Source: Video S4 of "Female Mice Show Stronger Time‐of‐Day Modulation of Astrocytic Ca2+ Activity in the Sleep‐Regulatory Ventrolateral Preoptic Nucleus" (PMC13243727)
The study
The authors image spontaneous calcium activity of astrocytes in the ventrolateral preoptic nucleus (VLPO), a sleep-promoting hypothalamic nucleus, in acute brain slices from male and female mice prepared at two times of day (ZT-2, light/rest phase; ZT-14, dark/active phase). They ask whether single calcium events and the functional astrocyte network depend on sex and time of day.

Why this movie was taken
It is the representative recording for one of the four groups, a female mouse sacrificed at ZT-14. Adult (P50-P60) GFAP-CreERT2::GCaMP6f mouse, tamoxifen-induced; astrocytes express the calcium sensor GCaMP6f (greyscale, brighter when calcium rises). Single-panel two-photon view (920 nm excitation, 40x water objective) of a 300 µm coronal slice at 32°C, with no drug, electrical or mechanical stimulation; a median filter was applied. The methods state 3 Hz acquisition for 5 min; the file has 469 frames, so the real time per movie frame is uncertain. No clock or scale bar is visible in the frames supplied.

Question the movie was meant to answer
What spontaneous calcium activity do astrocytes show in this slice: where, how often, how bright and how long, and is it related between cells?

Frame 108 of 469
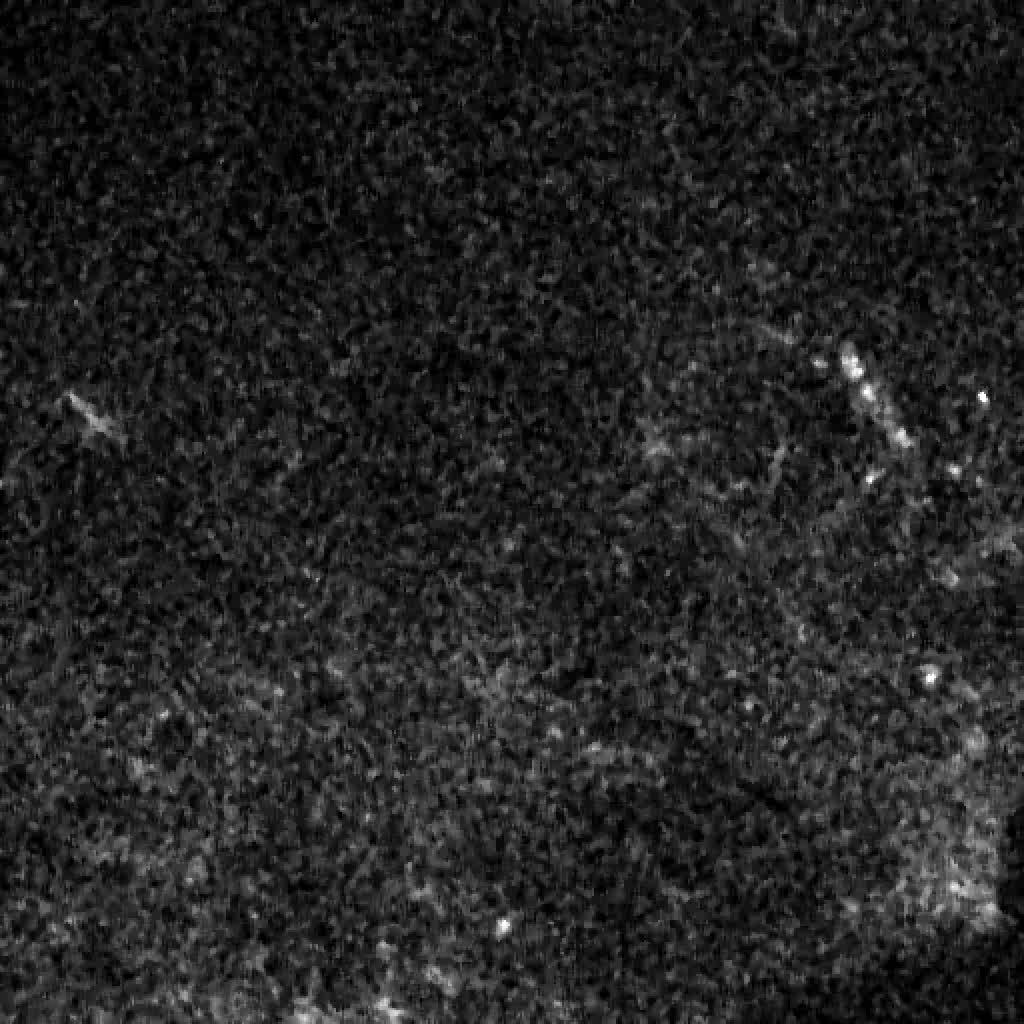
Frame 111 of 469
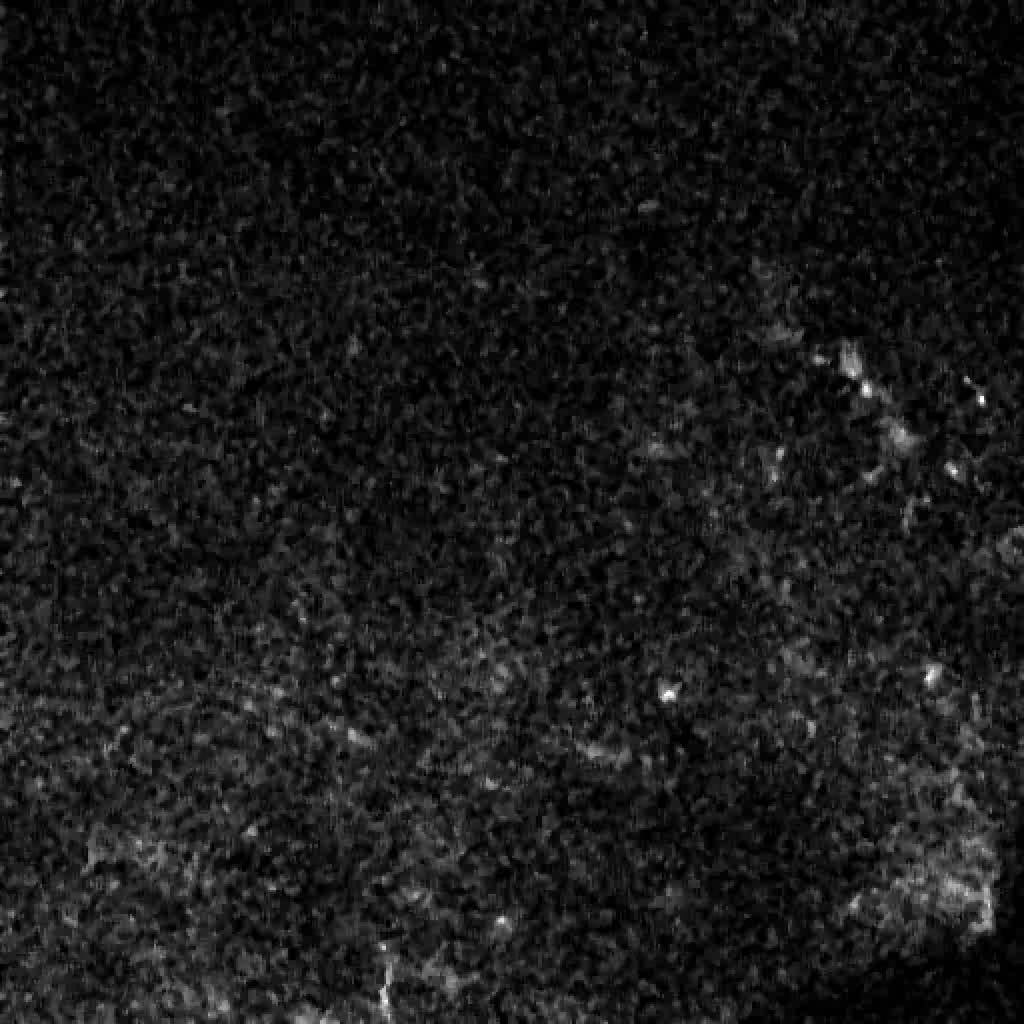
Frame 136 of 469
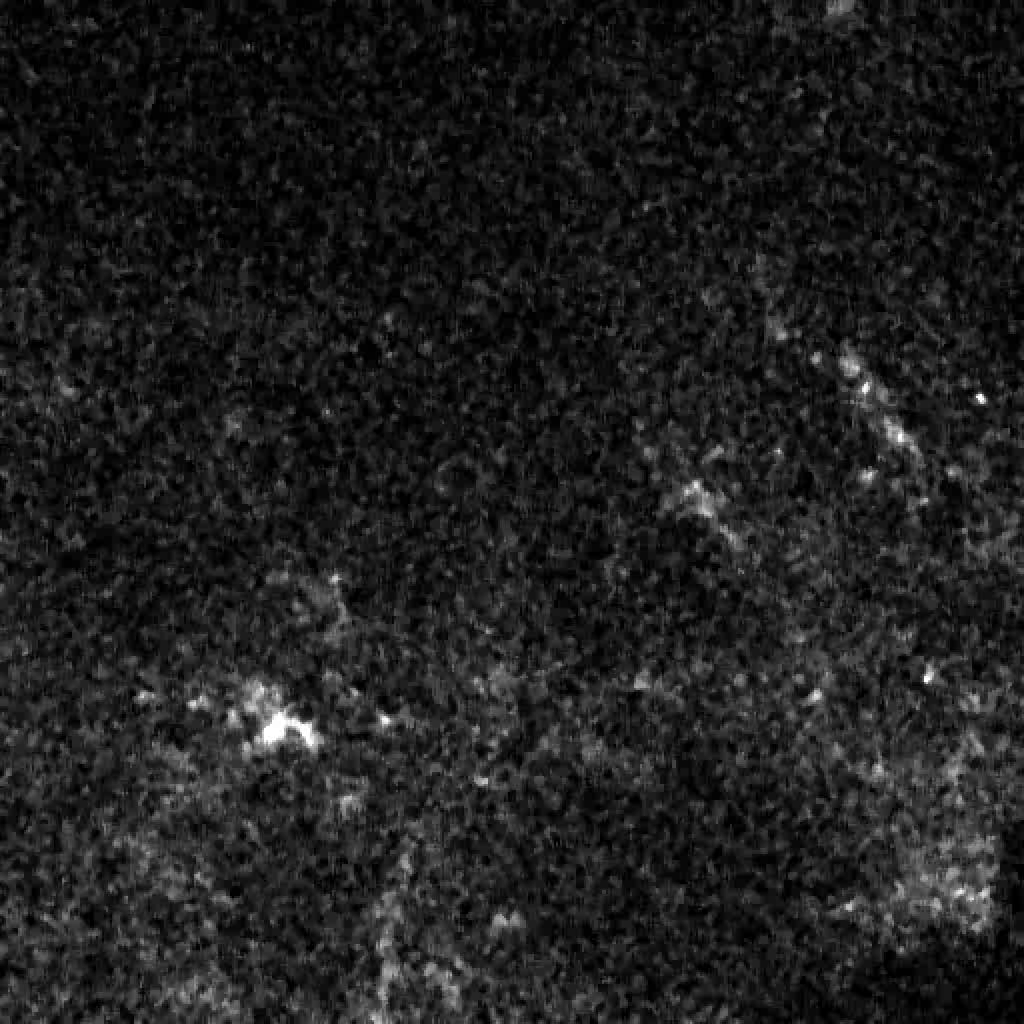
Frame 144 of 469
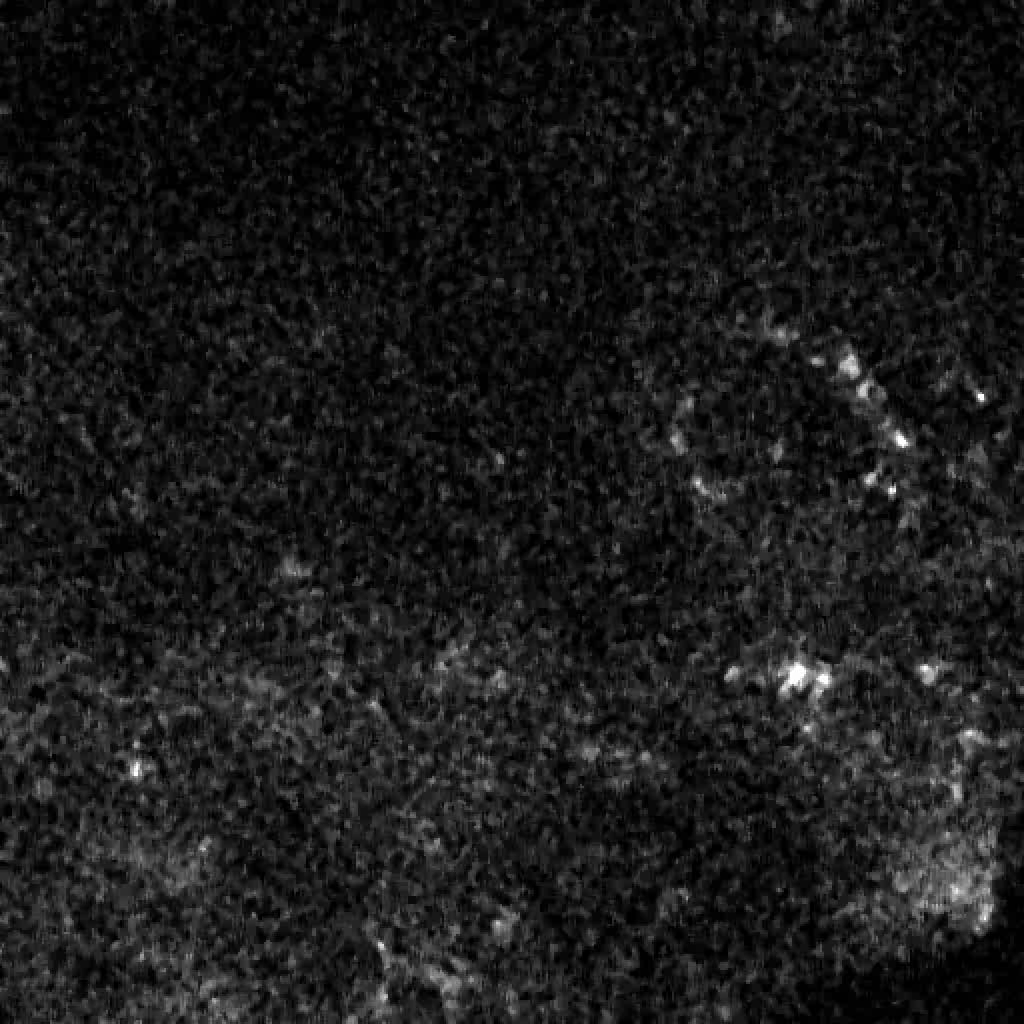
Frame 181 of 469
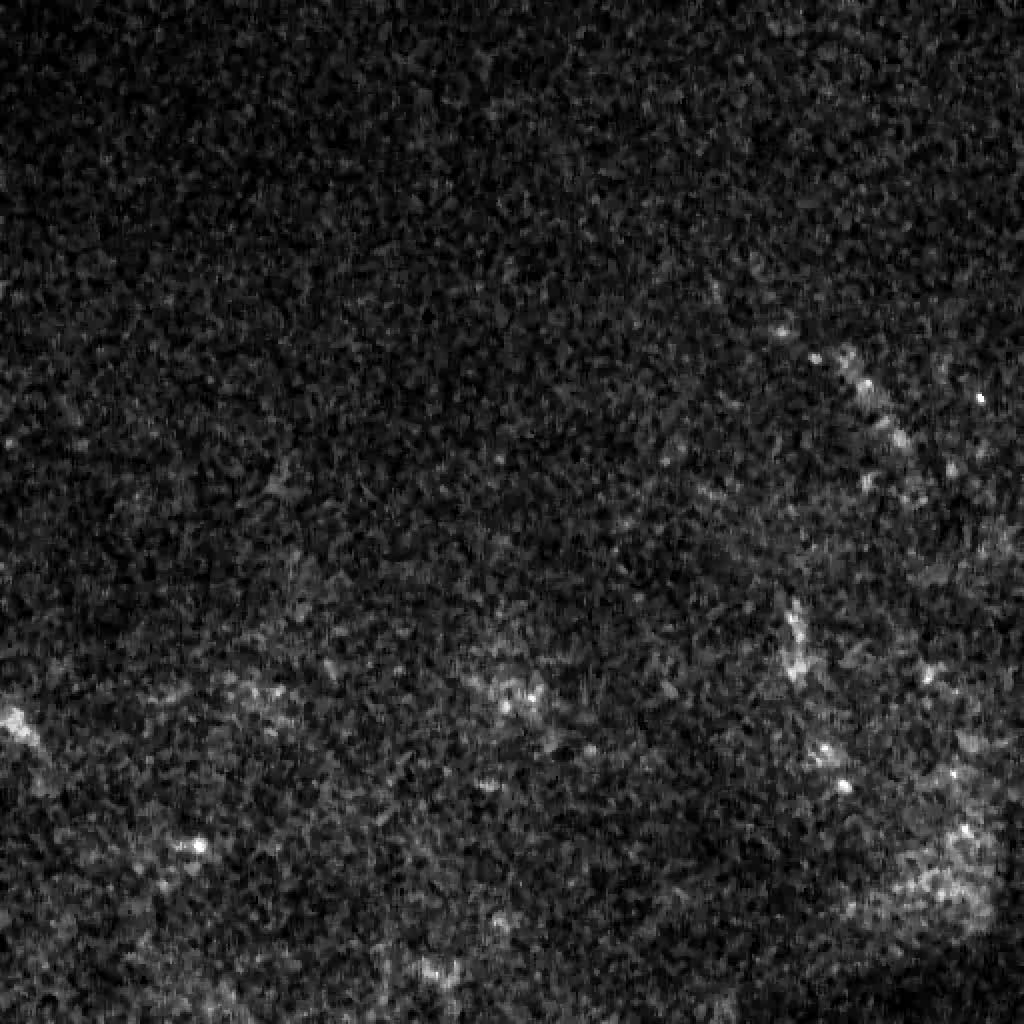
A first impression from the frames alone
Several different arms take turns at leading calcium into one probable soma, and some arm signals stop short of it. Seen in frames: the notes record an arm brightening before the hub in nine of ten hub events. The leading arm changes: inner at 67-70 and 228-230, side at 151-163, outer at 281, 308 and 390. Arm signals at 103-107, 186-190, 218-220, 411-412 and 422-424 leave the hub quiet. Known from other work: cortical and hippocampal astrocytes also carry arbor signals toward the soma. Inference: this VLPO astrocyte has no fixed pacemaker branch, and its soma integrates separate inputs, so repeated failures and successes in one unstimulated cell could be used to estimate a threshold. An out-of-plane branch could still be the true starting point.

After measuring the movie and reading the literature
Different branches lead one astrocyte's probable centre
In one unstimulated astrocyte from the mouse sleep-promoting brain area, 7 of 11 calcium signals in the cell's probable centre were clearly preceded by a signal in one or both of two branches, nine other branch signals left the centre quiet, and three centre signals ran back out into a branch.

What cannot be tested here comes first: there is no soma marker, no volume imaging and no stimulation, so that the bright centre is a soma, that the arms are independent, and that the centre adds them up are inferences. All counts are from one cell.

The cell lies at the lower margin of the female ZT-14 slice: a triangular body with an inner arm, an outer arm and a paler side patch. We traced each part, correcting one field jump near frame 80.

The body lit eleven times. In seven, a visible arm clearly lit first, usually by two frames: the inner arm alone once (230), the outer arm alone three times (257, 283, 311), both three times (392, 440, 456). An arm onset fell within four frames before the body in 7 of 10 strictly defined events, against 1.5 by chance (p=0.002). Clipping would bias against this order. Nine arm signals left the body quiet.

Four events do not fit. The side patch was bright but stationary from 152; at 163 body and trunk lit together, so no wave came visibly from it, and it may be another cell. The 67 arm signal was gone about three frames before the body rose at 74. The 138 lead is one frame. The 263 event began at the body's edge. After 163, 263 and 283 the signal left through the inner arm.

Does the body add inputs? Two or more arms first gave a body event in 3 of 3 episodes, a single arm in 6 of 15, after removing two rows of a check that were tails of earlier events. The size difference is significant (p=0.010, recomputed by hand) but the success rate is not (p=0.10), and the grouping was chosen after viewing. One of the strongest body events followed one arm alone. Among single-arm episodes, successes had larger arm signals than failures (p about 0.01), so arm size may matter rather than number. Yet a very strong inner-arm signal at 289-294 gave only a small body bump. Joint arm onsets could also come from a source out of plane (p=0.07). No threshold is measured.

The other three movies do not clearly repeat it: 2 of 13 tested sites, the target included, pass p<0.05 uncorrected.

The source paper sums signal per region; its three figures and its legends file show no arm-to-body timing. Arbor-first signals, failures, a spatial threshold and outward spread are known in cortex (PMC11649242), and fading or successful centripetal events in hippocampus (PMC11089000). What remains is a single unstimulated VLPO example.

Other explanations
1. Larger events recruit more arms and the hub, without summation (about 50% as cause of the two-arm effect). For: single-arm size already separates success from failure. Not separable here. The Spearman value of 0.55 in a check includes the two faulty rows and is not relied on.
2. Hidden common source out of plane (30% for two-arm events). For: UL and LOW brighten together at 390 and 454 with the trunk between still dark; they coincide within 2 frames 4 times vs 1.8 expected, p=0.07; within 4 frames p=0.14, neither significant. Against: continuous visible fronts in single-arm events (228-231, 281-283).
3. Hub is a branch point or sheet round a neuron, not a soma (25%). For: UL curves round a dark body; no marker. Against: compact triangular body that fills after its arms.
4. SIDE belongs to another cell (35%). For: slow (16 frames vs 2-10) and weakly correlated with hub (0.15 vs 0.47-0.49). UL or LOW being another cell: 10%.
5. Artefact or chance (under 3% for arm-first order): checks.

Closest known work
Nearest: PMC11649242 (passages read): cortical astrocytes, 995 responses; arbor leads soma, soma fires above ~23% of arbor active, then outward surge; threshold also seen in slices with ATP; somatic activation absent in Itpr2-/-. Same: arm first, failures, outward spread, integration. Differs: evoked, cortex.
PMC11089000 (passages read): awake hippocampus; centripetal propagation along processes, some distal events fade before the soma. Same: spontaneous conditional success. Differs: in vivo, mostly average delay maps.
PMC10278990 (passages read): locomotion signals begin in distal processes and reach the soma, called integrator. Differs: in vivo cortex.
PMC6482266 (abstract opening only): model of integration.
Left as new: one VLPO slice cell, unstimulated, with the same two arms followed through repeated successes and failures. A VLPO astrocyte search gave no such paper.

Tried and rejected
Drift, duplicates, saturation and chance timing do not explain arm-first order. 'Nine of ten arm-first' cut to 7 of 11 clear. SIDE as a propagating lead rejected. Two misassigned rows in a check removed, changing 8/17 to 6/15 and withdrawing both the Spearman result and the earlier statement that success and failure amplitudes simply overlap. Generality not shown. Two-arm coincidence beyond chance not shown.

